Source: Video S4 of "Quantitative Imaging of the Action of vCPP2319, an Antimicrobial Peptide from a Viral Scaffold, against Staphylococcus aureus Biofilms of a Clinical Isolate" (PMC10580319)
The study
The authors grow biofilms of S. aureus, including a strain isolated from a diabetic foot infection, and use quantitative imaging to test a cationic peptide, vCPP2319, alone or together with α-amylase, an enzyme that digests matrix polysaccharides.

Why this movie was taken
It is one of four matching movies (untreated, enzyme only, peptide only, both in sequence). Here a 24 h-preformed biofilm of the clinical isolate was stained, incubated with 0.13 mg/mL α-amylase for 4 h, washed, then incubated with 25 μM vCPP2319 for another 4 h at 37 °C. SYTO 9 (green) labels nucleic acid in all bacteria, with intact or damaged membranes; WGA Alexa Fluor 633 (red) binds sialic acid and N-acetylglucosamine residues in the matrix. Single panel, green and red overlaid: sequential confocal xy images, 63× oil objective, 15 frames. The frame interval, scale and depth of the plane are not given for the movie.

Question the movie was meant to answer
After both treatments in sequence, how are the bacteria and the stained matrix arranged, and do the bacteria keep or change their positions between frames?

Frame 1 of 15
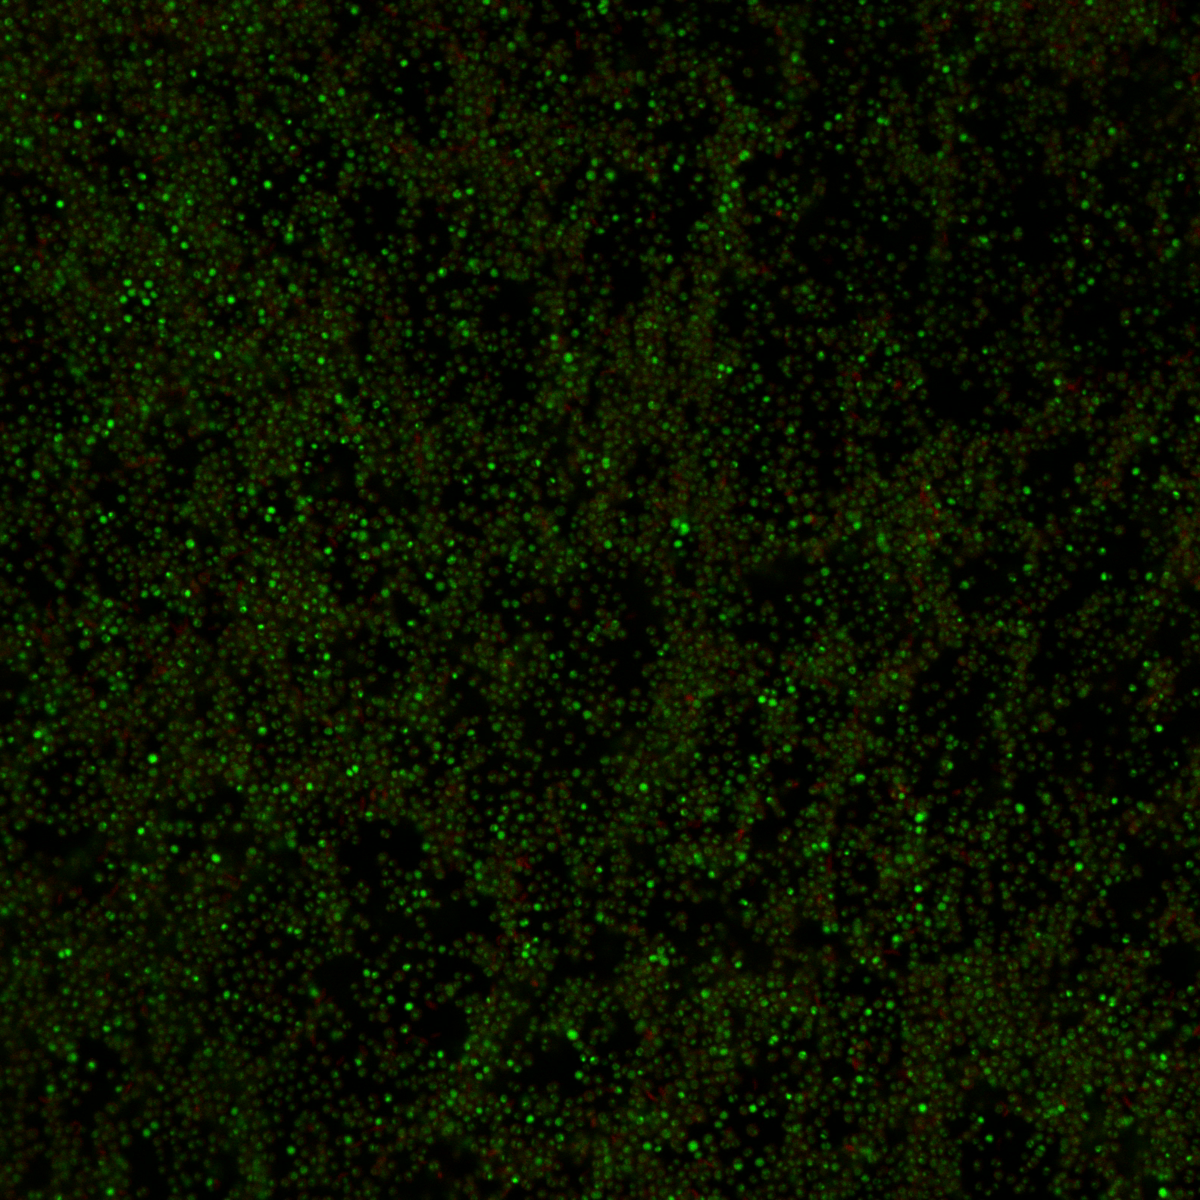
Staphylococcus aureus has built a biofilm here, a community of non-motile cocci normally held together by polysaccharide (notably poly-N-acetylglucosamine), proteins and extracellular DNA. Because the cells cannot swim, any displacement would have to come from loosened attachment, fluid drift, Brownian jiggling or growth. The two treatments were meant to act in order: α-amylase to cut matrix polysaccharide, then cationic vCPP2319 to reach the cells and bind their anionic envelopes. Amylase cleaves α-1,4-glucosidic bonds, whereas poly-N-acetylglucosamine is β-1,6-linked, so that polymer is not its obvious target.

After both steps, thousands of cocci still occupy this plane, as crowded patches and looser areas separated by cell-free gaps. Those gaps could be water channels, places where cells detached, or biofilm lying above or below the plane; one frame cannot tell. SYTO 9 varies strongly from cell to cell, which may reflect nucleic acid content, dye access or focus, but it does not report death. WGA outlines many individual cocci with a thin rim, probably N-acetylglucosamine in the wall and its teichoic acids, and the rims merge into a haze where cells crowd. Separate matrix is limited to short, scattered wisps between cells. Both the untreated and the peptide-only biofilm in the matching movies look more continuous, and the untreated one has much stronger WGA signal, but display settings may differ and peptide alone also goes with weak WGA, so the loss cannot be credited to amylase alone. Whether the remaining cells are anchored needs the next frames.

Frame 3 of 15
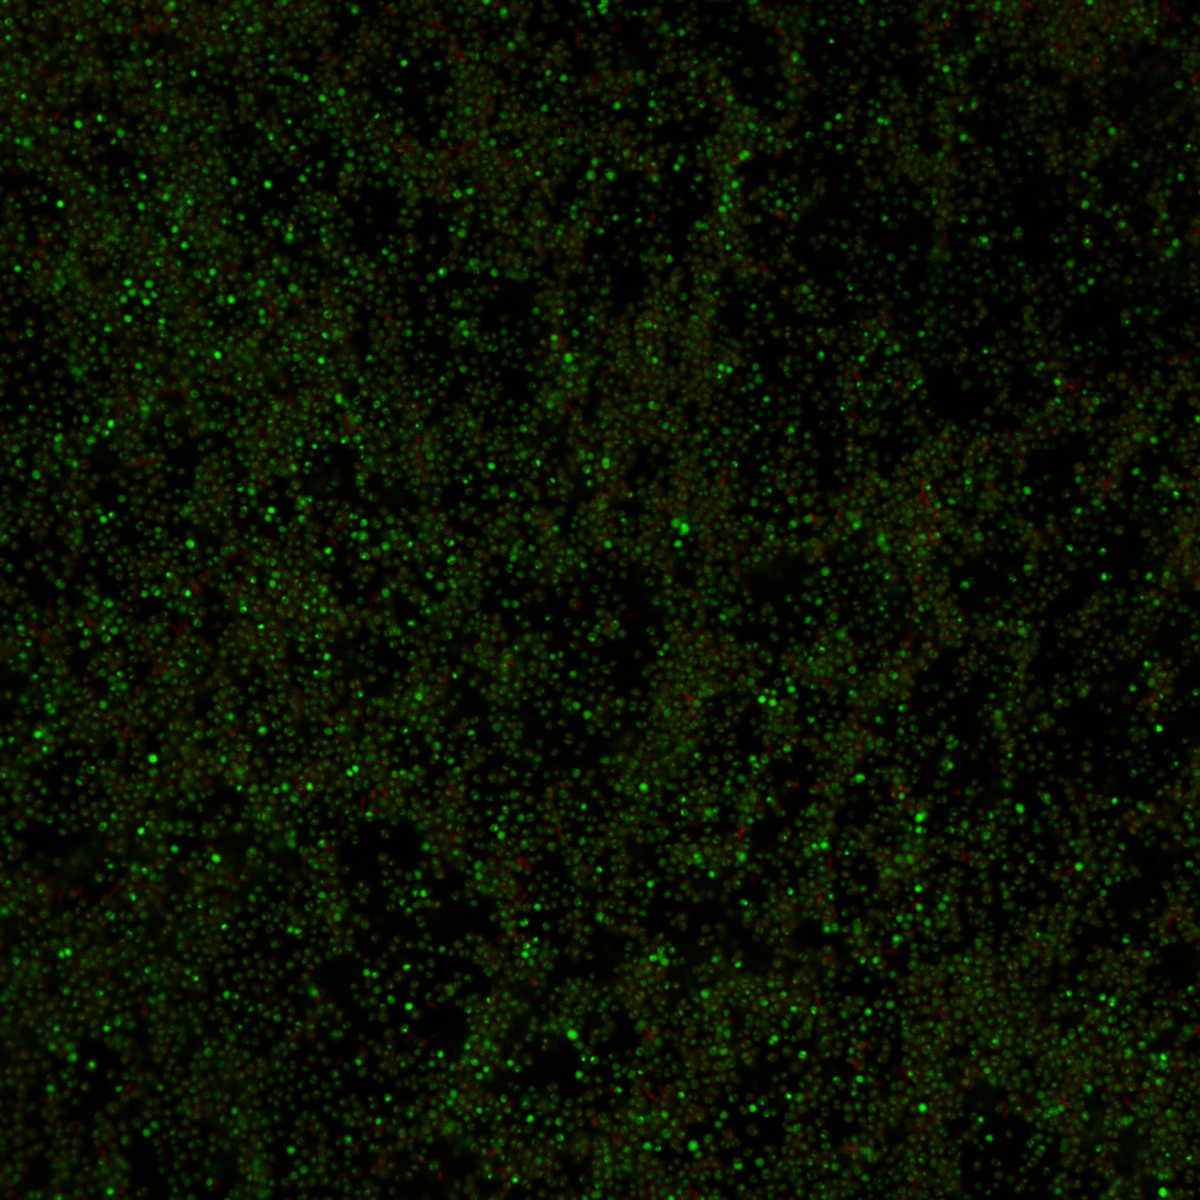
The remaining cocci are holding their places. Bright individuals, tight pairs and small clusters keep the same neighbours across these frames, including in the looser areas. WGA-stained wisps stay beside the same cells, and no coccus visibly drifts into or across the gaps, so those gaps are stable features of this plane rather than sites of detachment during this interval.

A free coccus about 1 µm wide would diffuse roughly its own diameter within a second or so in water. Unless the frames are very closely spaced, these cells are therefore probably tethered to the surface, to each other or to residual matrix. Proteins, extracellular DNA and poly-N-acetylglucosamine could still hold them after amylase, though WGA cannot separate these contributions. Staying put says nothing about survival, because cells killed by the peptide could remain anchored just as well.

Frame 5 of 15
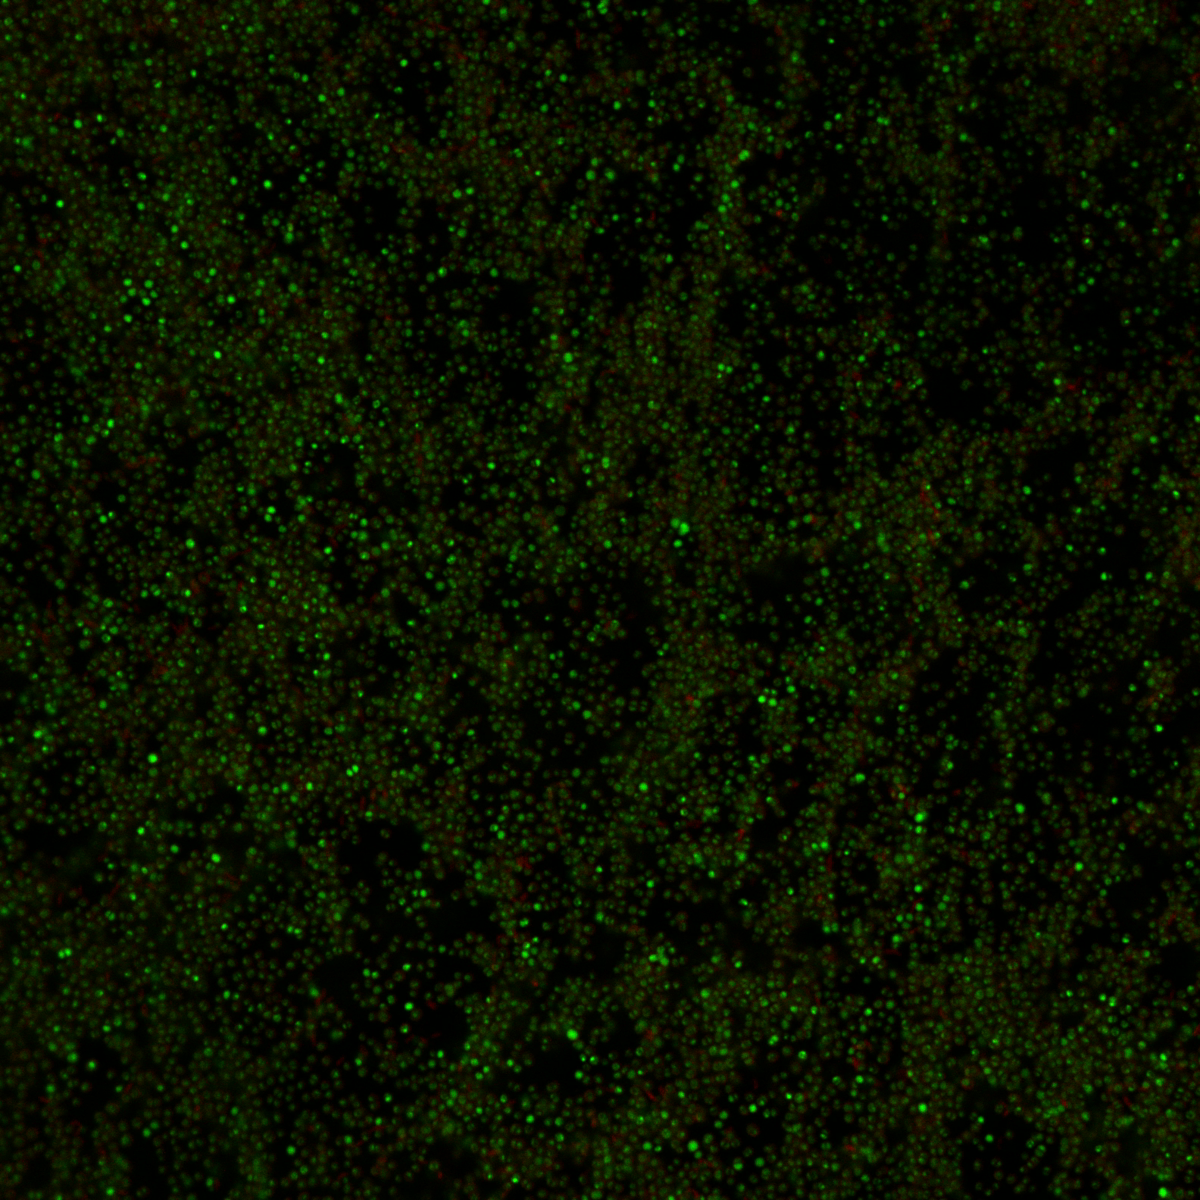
The cocci remain anchored, with no visible detachment, arrival or rearrangement. Even the loosely populated areas, where weak tethering should show first, keep the same single cells and pairs along the same gap edges, and the WGA-stained wisps stay beside the same neighbours. Many of these sparse cells have no visible WGA-positive strand joining them to others, so they are probably held by direct adhesion to the surface or to cells outside this plane, or by proteins and extracellular DNA that WGA does not report.

Most bright and dim cocci keep their relative SYTO 9 signals, which argues against cells bobbing through the focal plane as the source of the variation. A few bright cocci break the rule: one in a sparse area loses about 40% of its signal by frame 5 while its neighbours hold theirs, yet it stays round and in place. Such a single-cell loss is not a focus effect; membrane leakage, change in nucleic acid or dye binding, or unusually fast bleaching could cause it. No coccus visibly divides or disappears, but the unknown frame interval means this cannot show whether growth has stopped.

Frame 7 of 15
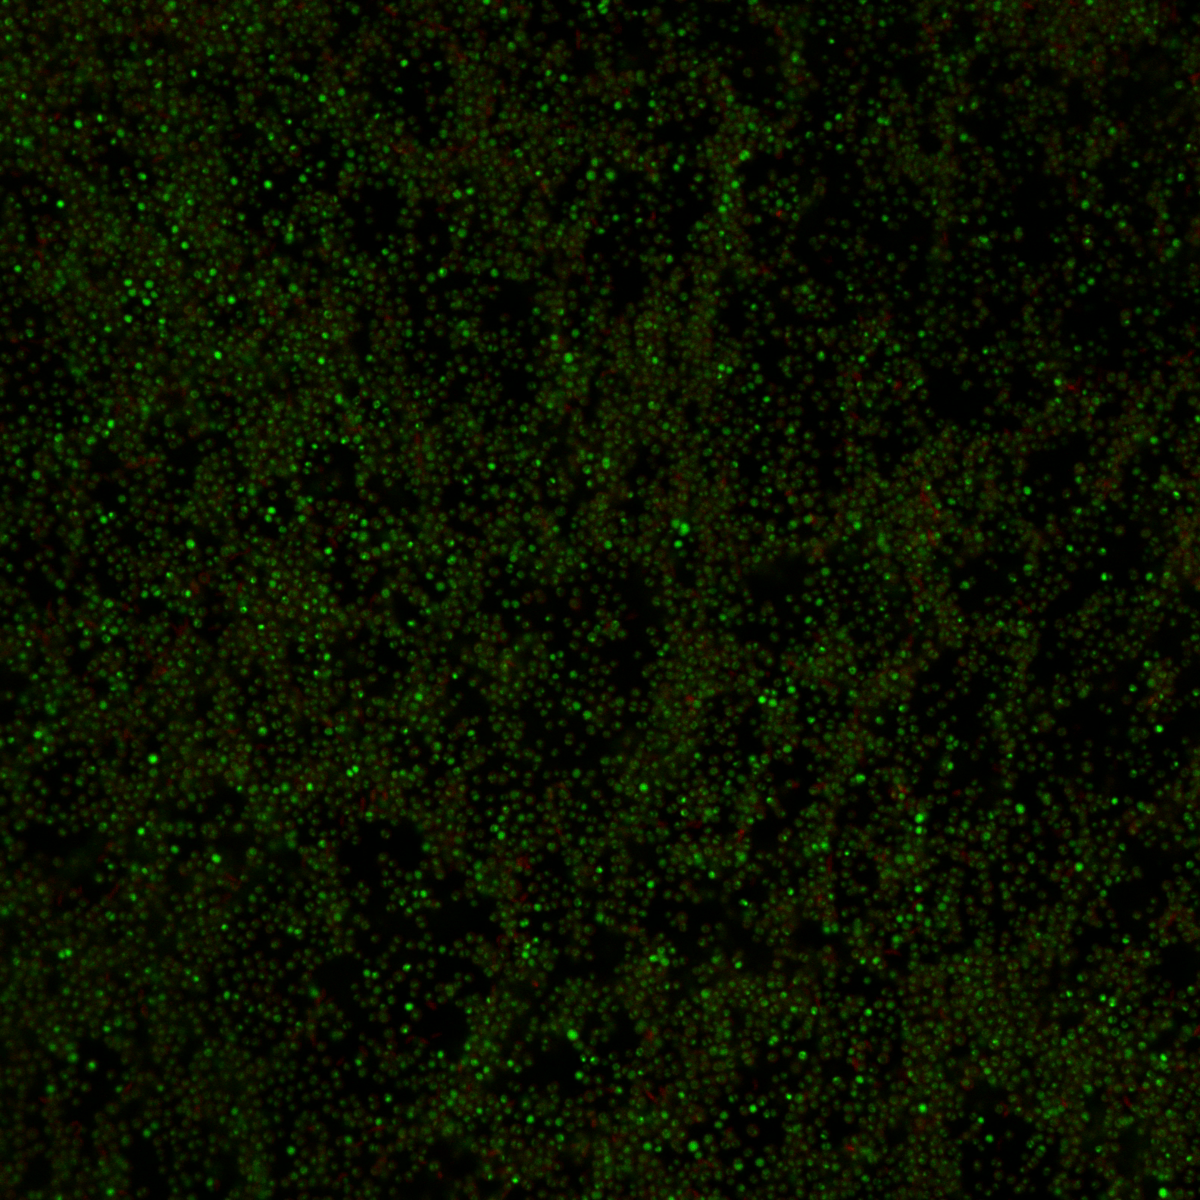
The cocci still do not move. Bright singles, pairs and the sparse cells bordering the gaps keep the same neighbours, and no gap fills or widens. Continued anchoring even around the most open areas suggests that the cells remaining after both treatments and the wash are the firmly attached ones, though what was lost earlier cannot be seen here. The WGA-stained wisps also keep their places and nearly all their signal, so nothing here shows matrix breaking down or strands working loose.

What does change is SYTO 9 in single cells. Most cocci differ only by a few per cent, but a small minority of bright ones fade strongly while the cells touching them stay as they were; one loses about 40% between frames 6 and 7. They keep their outline and position, so they have not burst or detached. Leakage through a damaged membrane could let dye or nucleic acid out while the wall stays intact, but light damage during scanning or displacement of the dye from nucleic acid would look the same.

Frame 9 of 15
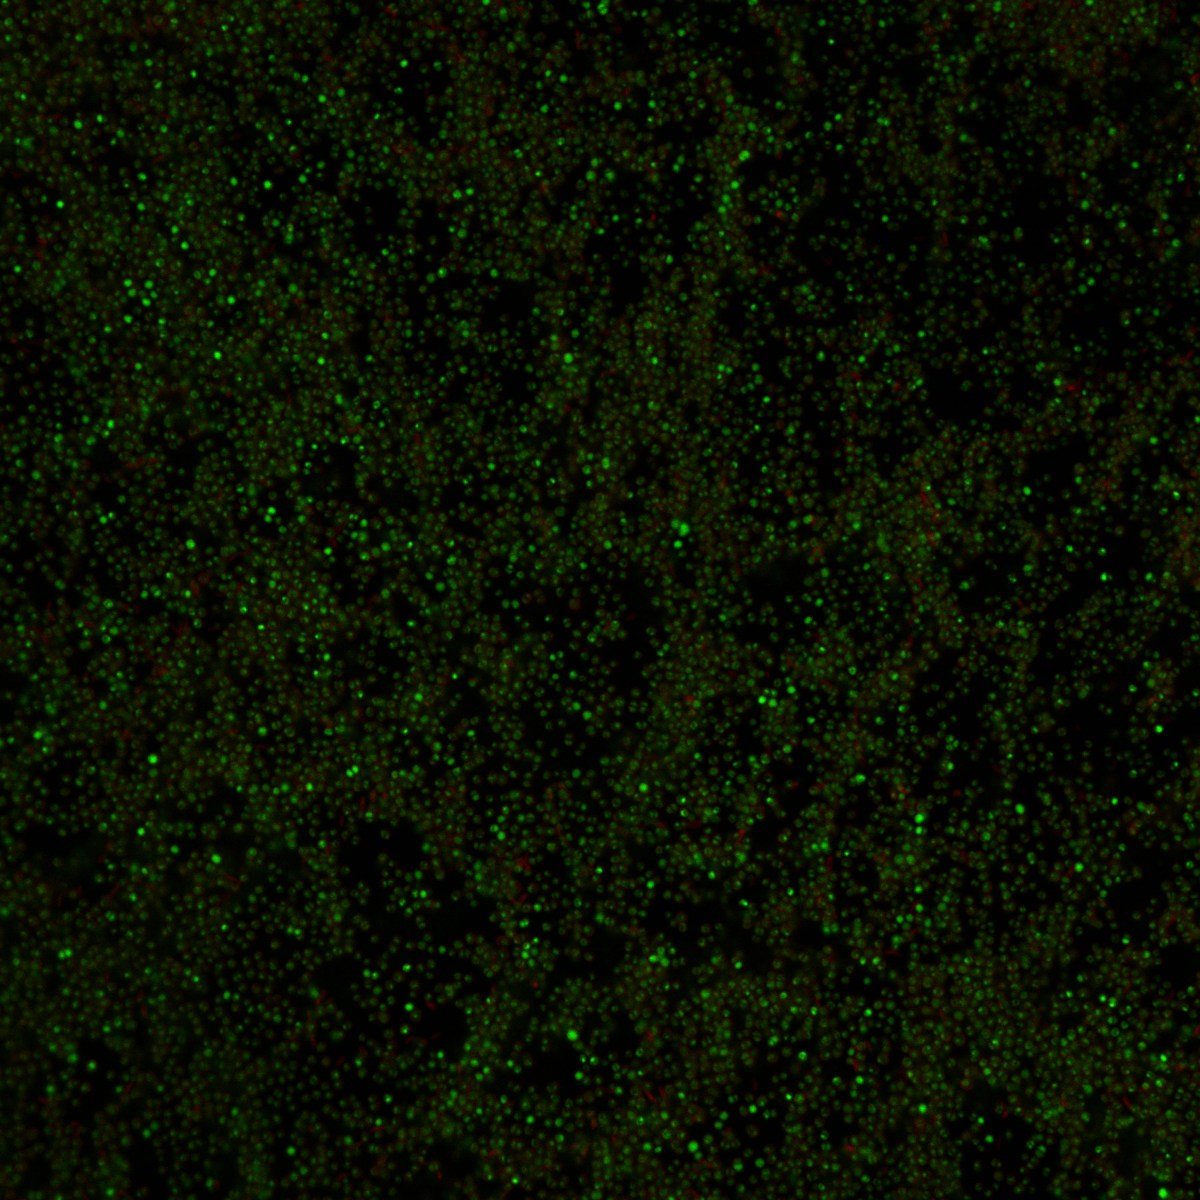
The cocci keep their attachments, with no visible drift, detachment or division: the bright chain along the edge of a crowded band, the tight pairs and the isolated cells around the most open gaps all keep their neighbours. The WGA-stained wisps also persist beside the same cells, with no progressive matrix loss.

SYTO 9 changes in two ways. Broadly, the brightest tenth of the cocci are now about 8% weaker than at the start while the dimmer half has hardly changed, and one side of the field has weakened as the opposite side has strengthened, which fits a small focus shift across an uneven layer with some bleaching. Separately, about one in a hundred of the brighter cocci has lost over 40% of its signal relative to the cells around it, each on its own schedule. That staggered, cell-by-cell pattern is what delayed membrane failure would give, and a permeabilised coccus can stay round and attached within its thick wall. It is not proof of peptide action: scanning light could damage or bleach some cells too, and the peptide had already acted for 4 h.

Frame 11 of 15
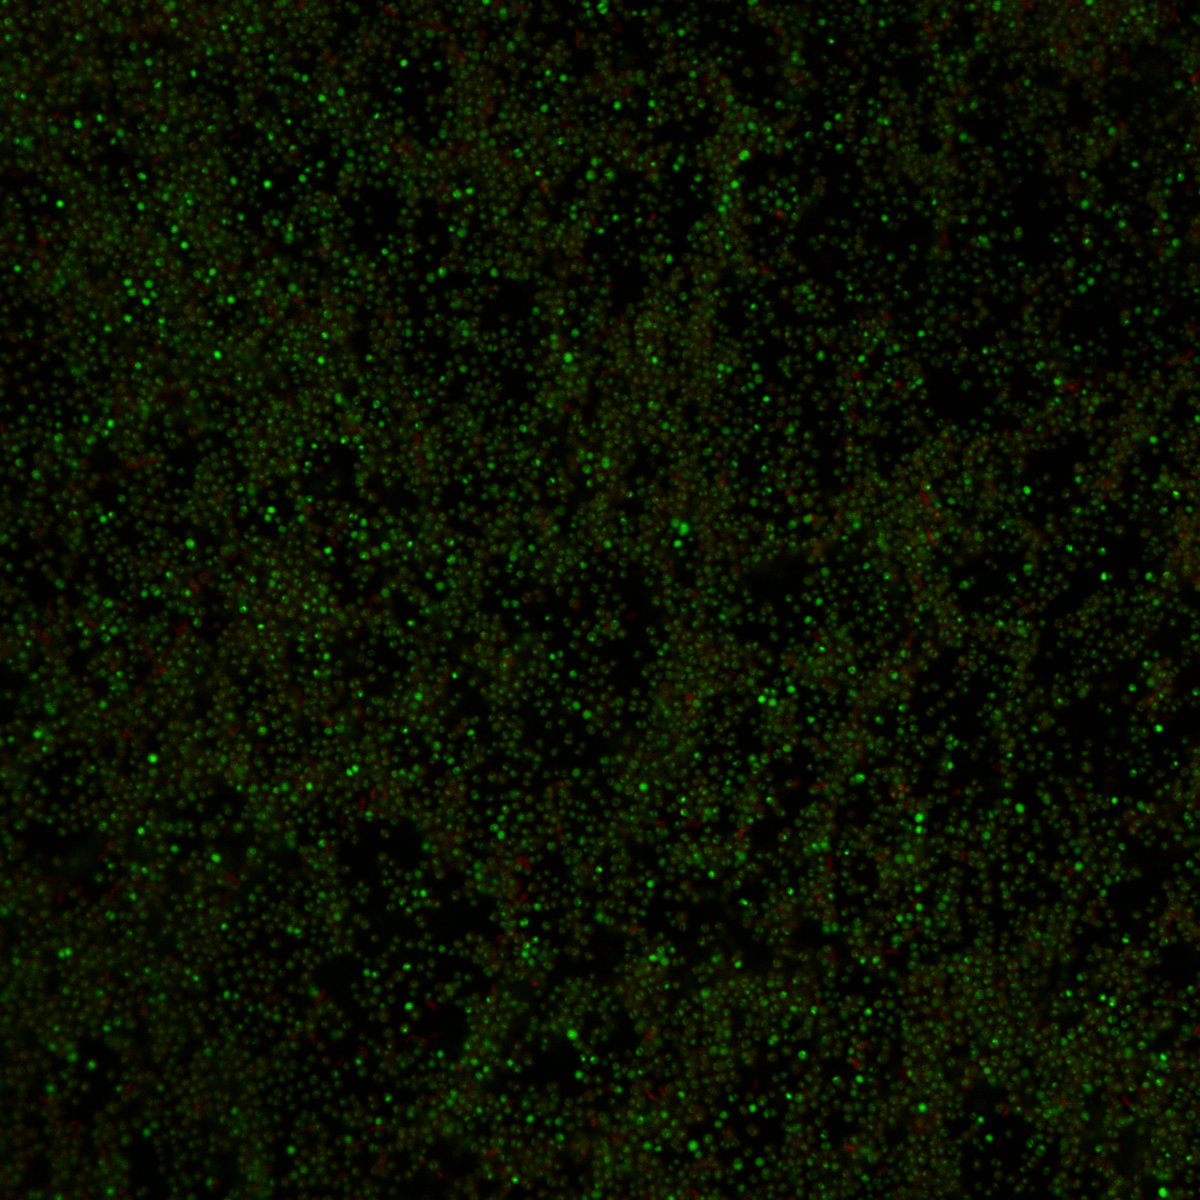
The cocci remain fixed both individually and as a community. The chain beside the crowded band, the tight pairs and the sparse cells bordering the open gaps keep their spacing, and the WGA-stained wisps stay beside the same cells. Nor do whole patches slide against each other, spread or sag into a gap, so the remaining biofilm shows no sign of slow collective relaxation, which a badly weakened matrix might allow.

This is a mild mechanical test, however. If the fluid is still, as it seems to be, only thermal agitation pulls on the cells, and a few adhesive bonds could resist that. Amylase could therefore have weakened cohesion without releasing these cells; applied flow would be needed to reveal it. More bright cocci are losing SYTO 9 one by one: some have faded steadily since early frames, and others that had held steady are only now beginning to weaken beside unchanged neighbours. The later starts are hard to explain by simple bleaching, which should act from the first scan, and suggest a change of state in those cells. They keep their shape, so neither bursting nor death is shown.

